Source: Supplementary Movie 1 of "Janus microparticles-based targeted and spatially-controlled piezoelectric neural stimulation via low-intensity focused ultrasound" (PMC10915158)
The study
The authors make 20 µm porous silica spheres (PEMPs), one half coated with a nickel/gold film and magnetised, the other half carrying barium titanate nanoparticles. They test them in cell culture as wireless neural stimulators driven by low-intensity focused ultrasound, with external magnetic fields for moving and turning them.

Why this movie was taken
It belongs to the tests of magnetic actuation. A PEMP in a dish of cultured cells is exposed to an out-of-plane rotating magnetic field (10 mT, 5 Hz, printed in the frame) from an electromagnetic coil system. The movie's caption mentions no ultrasound. The cell type is not stated for this movie; the paper uses rat primary hippocampal neurons and human SH-SY5Y cells, among others. Single greyscale transmitted-light panel, no fluorescent marker. A title card comes first; green graphics are added by the authors. Labelled "Real time"; no clock. Scale bar 50 µm. Many frames in the file are repeats.

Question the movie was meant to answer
How does the particle move among the cells under the rotating field, and where does it go relative to the cells chosen as targets?

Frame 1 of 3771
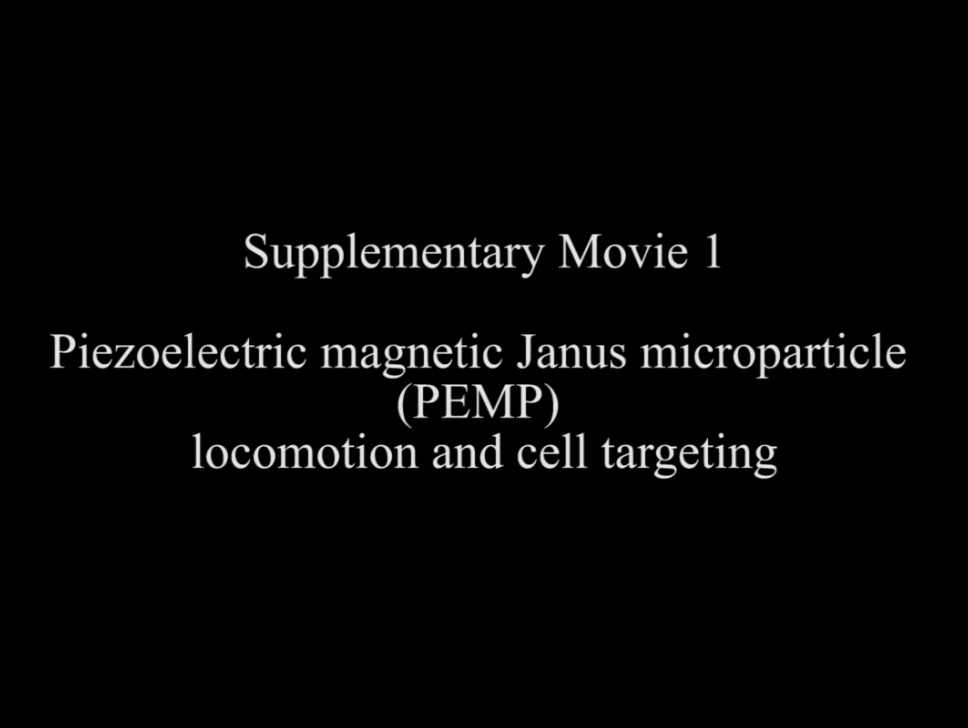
The system pairs cultured cells with a 20 µm porous silica sphere, comparable to or larger than a typical neuronal soma. Cells grown on a dish hold themselves down through adhesions linked to their cytoskeleton and, if they are neurons, spread thin neurites between cell bodies; the cell type here is not stated. The particle has no motor of its own. Its magnetised nickel/gold half carries a magnetic moment that should follow the rotating field, and because that rotation is out of plane, drag against the dish or cell surface should turn spinning into rolling, at most five turns per second. Its other half carries barium titanate, which in the wider study turns ultrasound pressure into local charge that could shift a nearby membrane's voltage and open voltage-gated channels. That effect would fade quickly with distance in saline, so closeness to the chosen cell matters. With no ultrasound mentioned, this movie probes delivery: whether the particle can cross a bed of soft, adherent cells, reach its targets and leave them in place.

The state of the culture is still unknown, because the frame is only a title card announcing locomotion and cell targeting; neither cells nor particle are visible yet.

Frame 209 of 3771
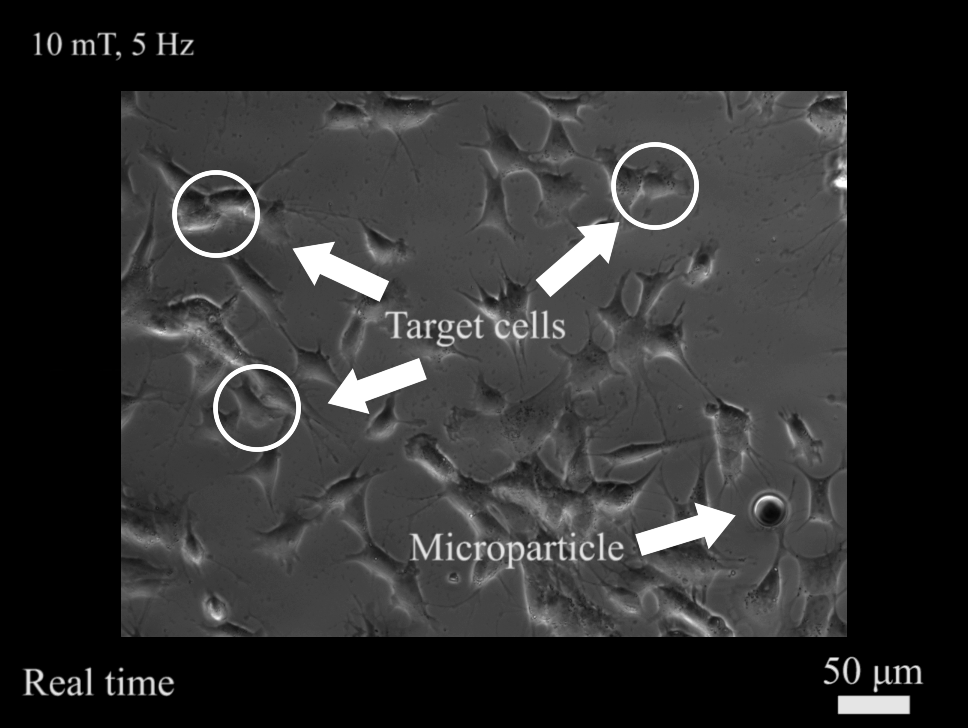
The cells are alive-looking, firmly spread and subconfluent: many are polygonal or spindle-shaped, with tapering processes that probably contain actin and microtubules and are anchored by adhesions at their ends. Some touch neighbours or pile into thicker clusters, while open substrate lies between others. This shape could suit SH-SY5Y or glia-like cells, but it does not identify the type.

The particle sits between cell bodies, over a thin process that emerges from under it toward a small cell, so it already has a cell part beneath it. Its dark body with a bright rim may reflect the metal cap, though refraction by a sphere could look similar. Many spread cells are wider than it, so my earlier size comparison holds for compact somata rather than these flattened cells. The three marked targets lie roughly 240 to 440 µm away, too far for local piezoelectric charge to matter: a flat cell tucked against the end of a bundle, a compact cluster, and a low spread cell that may be two touching cells. Slip-free rolling at 5 Hz could cover at most about 310 µm per second, less with slip or adhesion. Movement cannot yet be judged from this first view.

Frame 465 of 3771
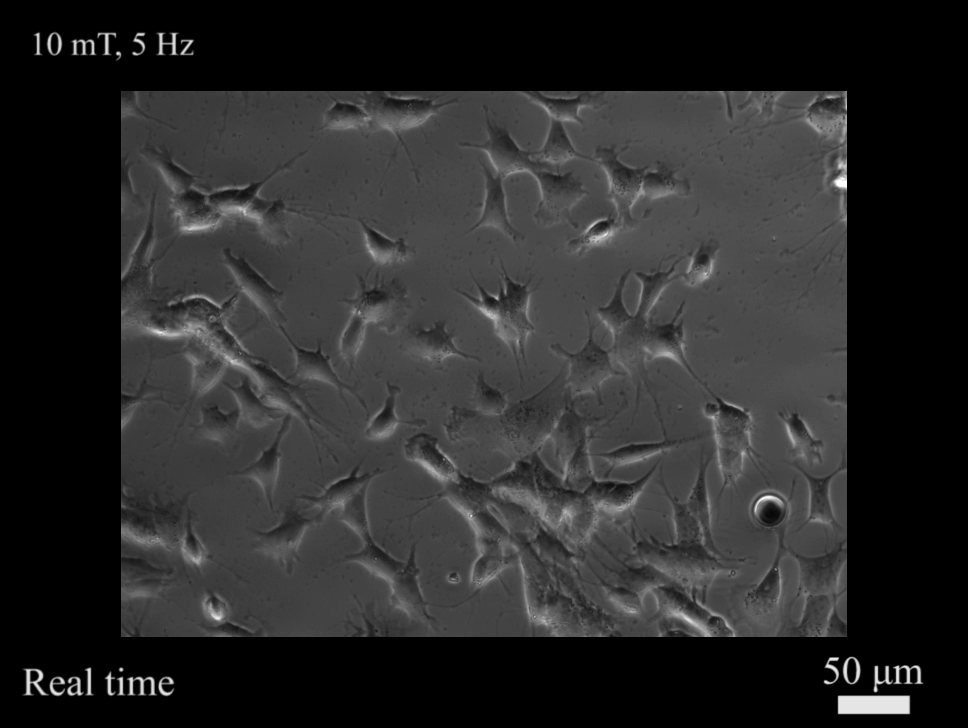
Neither the cells nor the particle have changed, because nearly all of this stretch is one held image, so it cannot show that the particle is stuck, or that the field is on and failing to move it. When the labels clear and the recording starts to run, the particle still rests over the thin process in the gap, with the bright rim on the same side. It has neither rolled nor turned yet.

With the labels gone, the culture shows the terrain ahead. Several cells carry many spiky processes, perhaps filopodia or retraction fibres, while a broad, thin cell spreads almost flat around a granular centre, probably organelles near its nucleus. A few compact, bright-edged cells stand taller and are probably less firmly spread. Toward the nearest target, fairly open substrate lies beside scattered cells, but a direct route to the two farther targets meets piled, overlapping cells. There the particle would have to climb or detour, and uneven contact or adhesion could slow its rolling.

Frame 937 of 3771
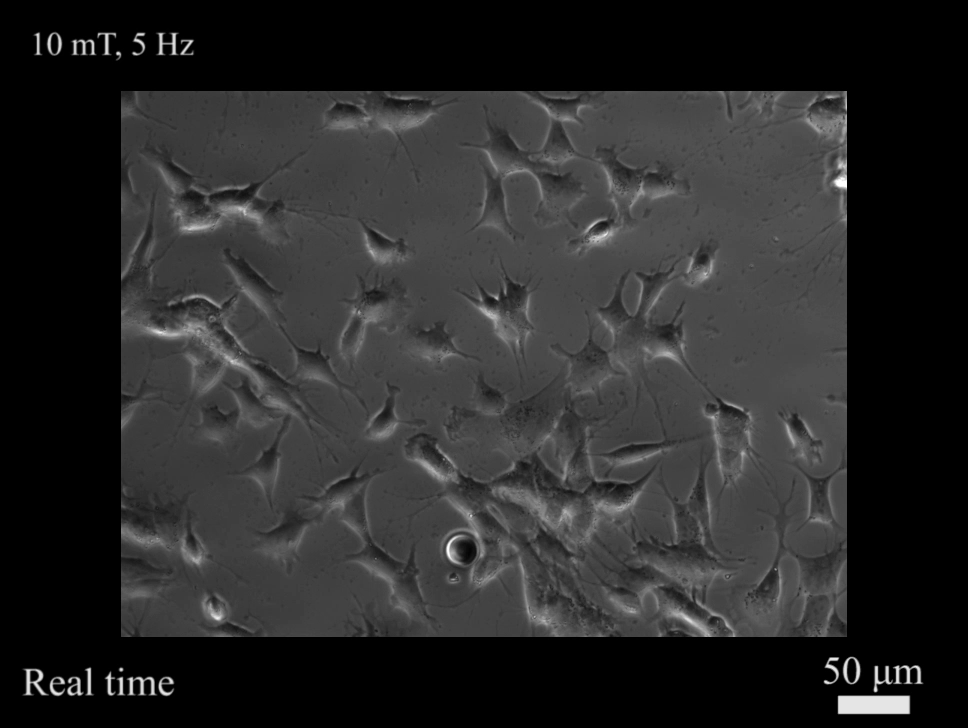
The particle is now rolling, and the cells bear its passage without visibly shifting. It first moves a short way toward the neighbouring cells at 10 to 20 µm per second, then turns back and crosses a spread cell and the piled cluster. Now beyond the cluster's far edge, it is about 215 µm from its start. Its bright side changes repeatedly and regularly, which a refractive rim alone would not explain. If the file runs at 60 frames per second, that rhythm is five turns per second, matching the printed field.

Even so, it travels at only about 40 µm per second over the cluster and 30 on leaving it, roughly a tenth of slip-free rolling. It therefore slips most of each turn, probably because it turns on a thin film of medium: published expressions for a sphere turning beside a wall give about that ratio for a gap near 0.1 µm (PMC10290129). The piled cells do not slow it. The early reversal probably reflects a steered rotation axis.

Cell outlines and processes along the route look the same afterwards, including the thin, branched process uncovered at the start. The particle's weight in water is probably only tens of piconewtons, while adhesions in other cultured cells hold nanonewtons, so a firm cortex and its anchorage could easily carry it. Arrival at a target is not yet established.

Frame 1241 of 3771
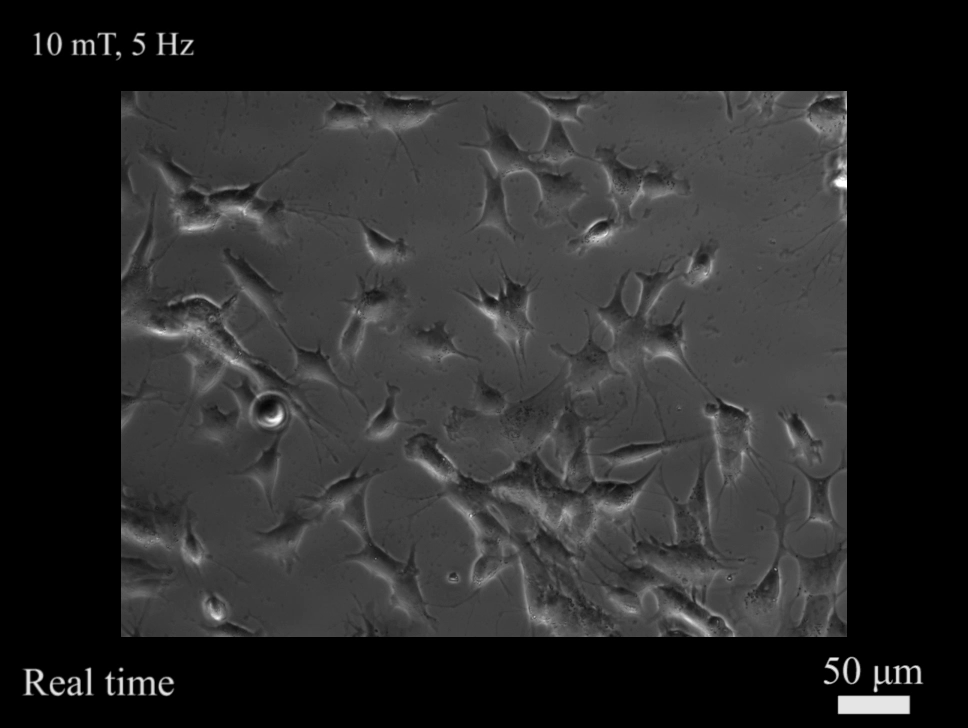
The rotating field carries the particle about 165 µm farther through the culture, and the adherent cells again keep their shape and position. It leaves the piled cluster, passes over the tip of a spread cell and runs fastest over the sparser substrate beyond, near 50 µm per second. It then slows to about 30 and stops where an elongated cell bundle ends beside a flat cell. The cell tip and the fine processes it covers look intact once it has moved on. This extends the earlier evidence from bulky cell bodies to slender processes, although intact outlines cannot exclude subtle membrane or calcium responses.

The cap keeps changing face until the particle arrives, then shows one fixed face for the rest of the interval, about 0.7 seconds, in which a 5 Hz field would turn it three times. Turning and travel end together, so the drive has probably been switched to a fixed or zero field; the particle is not spinning against the cells. It rests about 8 µm from the centre of the circle drawn around the first target, touching or overlying cells, close enough in principle for local stimulation.

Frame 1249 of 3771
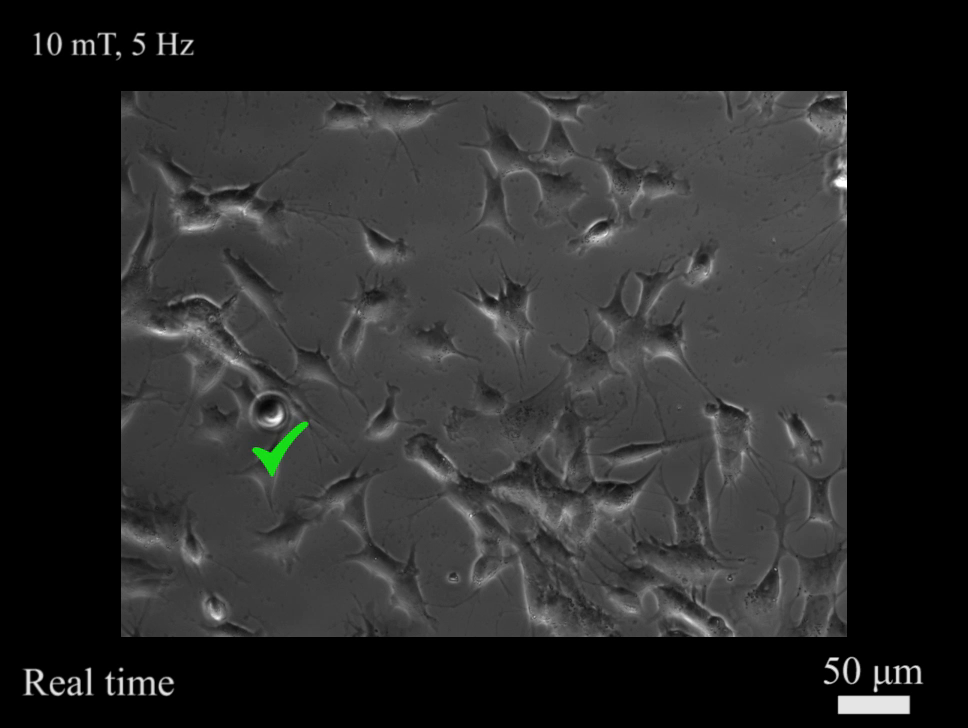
The particle stays at rest where the elongated bundle ends beside the flat cell, and the authors' tick now counts this as a target reached. Neither its position nor its cap face changes over these few frames, in which a 5 Hz field should turn it by about two-thirds of a revolution. The drive is therefore still not rotating, which fits deliberate parking. The cells keep their outlines.

The circle drawn at the start takes in the flat cell, the bundle's tip and a process from a small stellate cell. The particle overlies the edge of the flat cell and the bundle's tip, so the target is a small group rather than one identified cell. At this range, a charge on the barium titanate half could in principle shift the voltage of a small membrane patch, if that half faces the cell. With no ultrasound mentioned and no calcium or voltage reporter, this shows delivery, not stimulation.

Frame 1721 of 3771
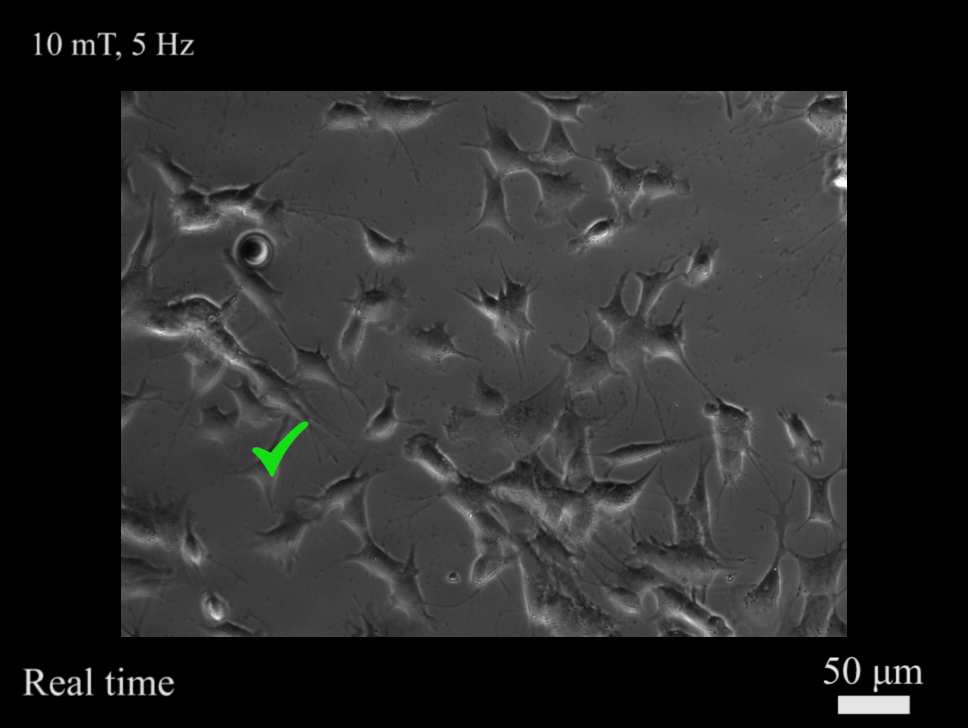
The cells at the first target let the particle go without being pulled out of shape, so whatever held them together was weak enough for the magnetic drive to overcome. It first stays parked for about 4.5 seconds more with one cap face, while free specks in the medium keep jiggling, so the recording is live. During this rest it creeps about 3 µm and then stops, so the contact does not lock it in place. When the cap starts turning again, the particle crosses the bundle's tapered end and follows the neighbouring spindle cell at about 35 µm per second. It is now about 115 µm from the first target, still moving and close to the next cell cluster.

The uncovered bundle tip and the spindle cell's thin tail look unbroken. The clean release makes strong adhesion unlikely. The contact of about five seconds was probably too short: in other cells, even beads coated with adhesion ligands are pulled on only after about 30 seconds (PMC3556026). The particle is now near the cluster, but nothing yet marks this as a second target.

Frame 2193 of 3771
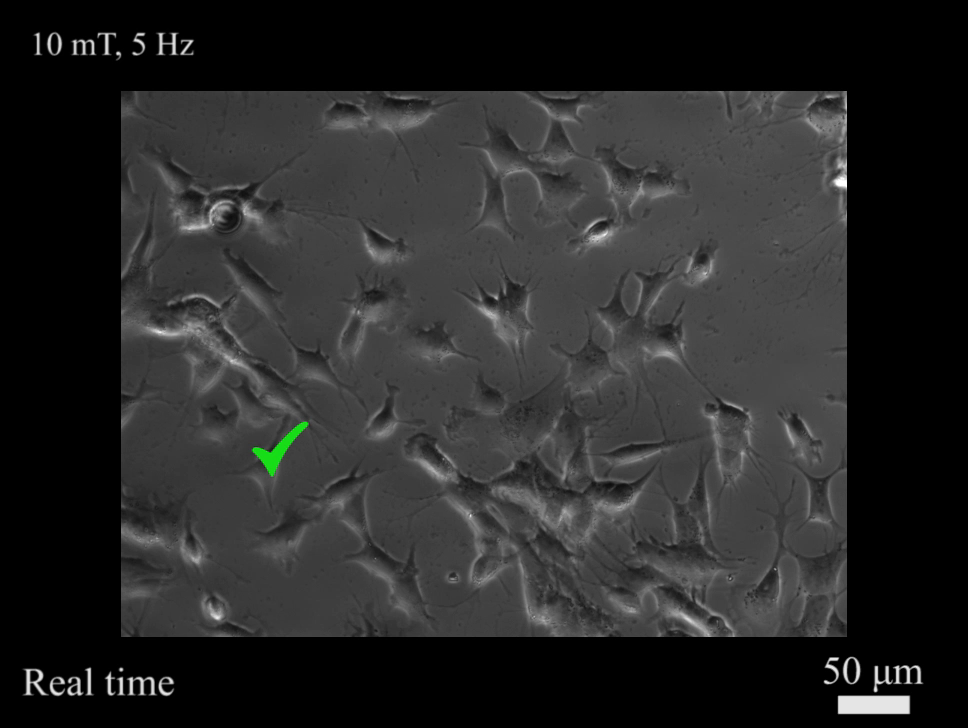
The cell cluster now carries the particle on its upper surface and still holds its shape. At the cluster's flank the particle slows to about 10 µm per second for roughly half a second while its cap goes on turning at the full rate, so here the raised cells do resist it. It then climbs on and crosses to the far edge. Smaller spherical rollers have stuck around the nuclei of endothelial cells (PMC8020797); this one gets over, perhaps because it is large relative to the cells.

The particle reaches its place in steps. It halts at the far edge, comes back, halts again, and moves once more before settling over the cell bodies, about 27 µm back from its farthest point and a net 30 µm from where it began. Each step has a turning cap. During the two halts the cap keeps nearly one face and the particle creeps 8 and then 5 µm outward, against the later return. The return was therefore driven steering, while the creep may be sliding on the sloping cell surface or a weak field pull. After it settles, no creep is seen.

Processes radiating from the cluster stay in place, so anchorage and cortex resist both rolling directions. Contact here is probably over thicker regions near nuclei, about 8 µm from the centre of the circle drawn around the second target, though no tick yet confirms arrival.

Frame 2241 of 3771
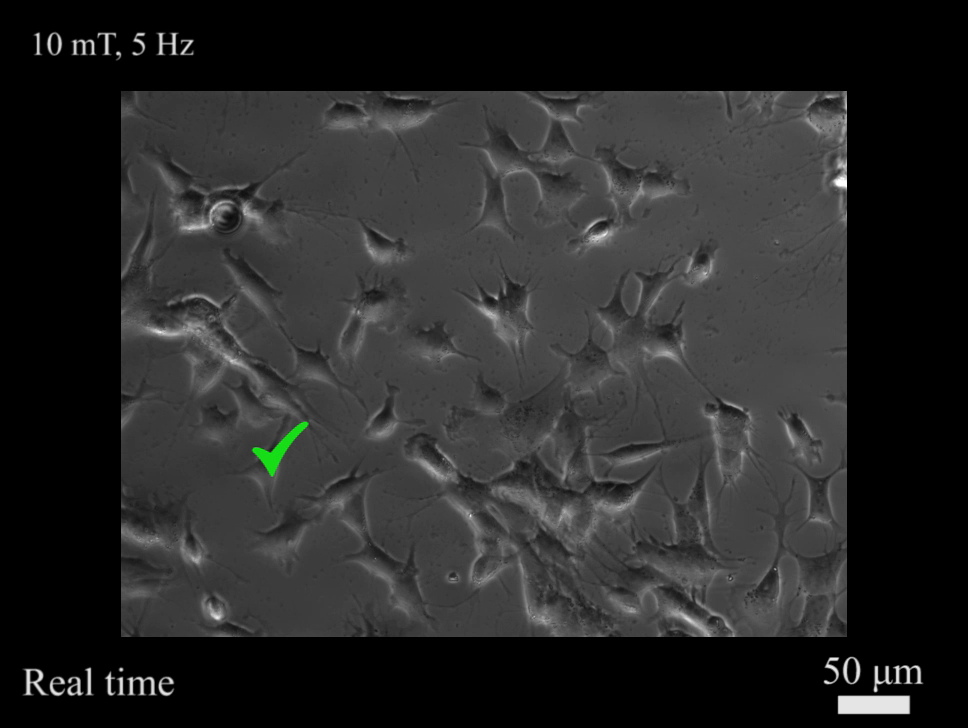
The cell cluster and the particle resting on it show no visible change: the particle neither slides nor turns, its cap pattern stays the same, and the cluster's radiating processes keep their positions. Free specks in the medium keep jiggling, so the recording is live. A particle following a 5 Hz field would turn about four times in these 0.8 seconds, so the field is paused or static.

The cell surface therefore supports a parked particle without letting it slip: since settling it has stayed put to within about 0.2 µm, unlike the earlier halts nearer the cluster's edge, where it crept. It probably now sits in a flatter or slightly hollow place between cell bodies. The stop resembles the one at the first target, but no second tick has appeared, so arrival is still inferred from position over the cell bodies. Unchanged outlines over so short a time cannot reveal whether contact alters membrane tension or calcium.

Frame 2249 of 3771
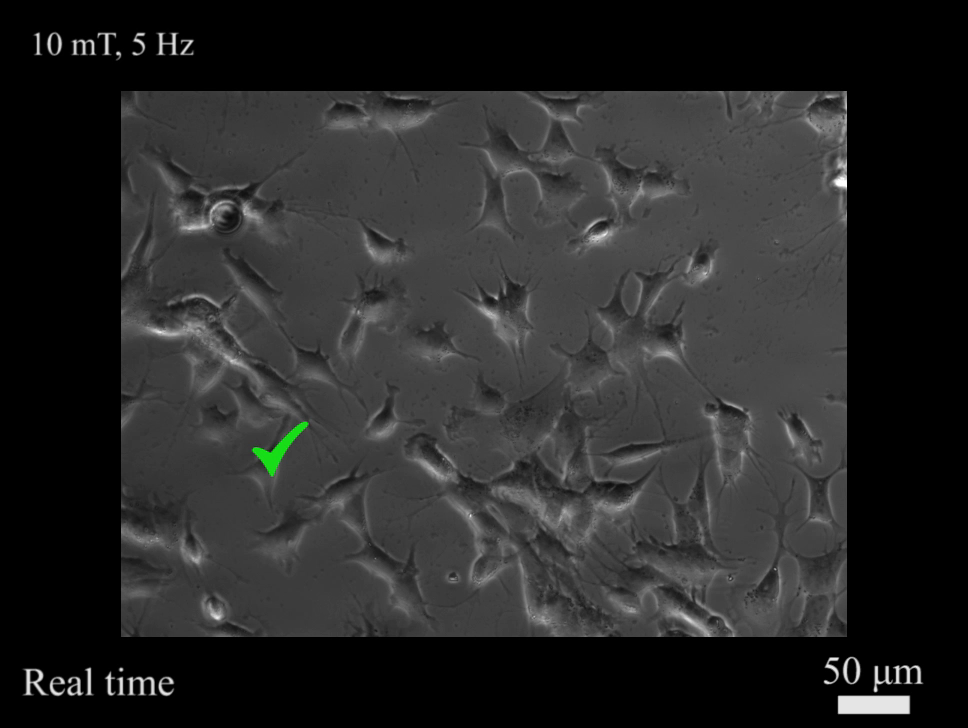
The cell cluster and the particle parked on it remain unchanged: the particle keeps its place over the cell bodies and its cap pattern, and the processes radiating from the cluster stay anchored. At 5 Hz the cap should turn by about two-thirds of a revolution over these few frames, so the drive is still paused or static, as at the first target.

The cells' cortex and adhesions are simply bearing a resting load. The interval is too short to show slower responses, such as membrane wrapping around the particle or cytoskeletal remodelling beneath it. Only the first target carries a tick, so this second arrival is still inferred.

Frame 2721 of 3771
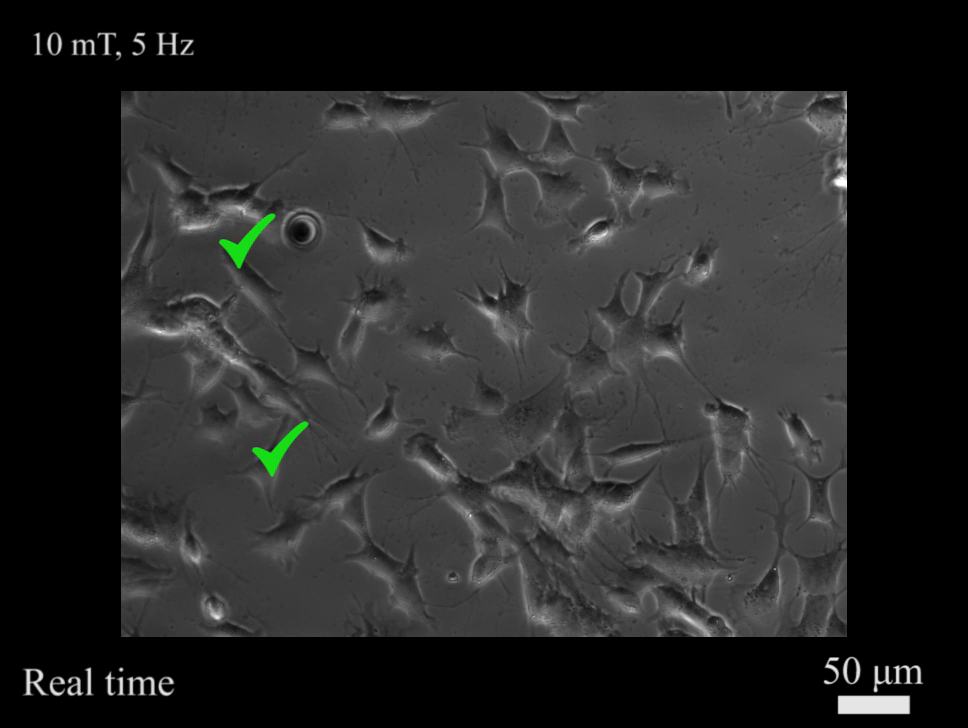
The cell cluster releases the particle without being dragged or visibly deformed, and the authors' second tick confirms it as a target, settling the arrival I had only inferred. The particle stays parked for almost three more seconds as the tick appears, without creeping. When the cap turns again it rolls about 25 µm back over the cell bodies to the far edge, at about 40 µm per second. It then reverses across the whole cluster and off its near side, overruns, turns around, and travels along the cluster's edge into the gap beside it at about 32 µm per second. It finishes about 55 µm from the target. A brief halt on the cluster again comes with a nearly fixed cap, so the drive is being applied in steered steps.

The uncovered cell bodies keep their outlines, although the tick hides part of one flank. This second clean release, after some six seconds of rest and two more crossings, suggests that adhesion remained weak even on thick cell regions, probably with little membrane wrapping. Fine processes bridging toward a neighbouring cell remain visible beside the particle.

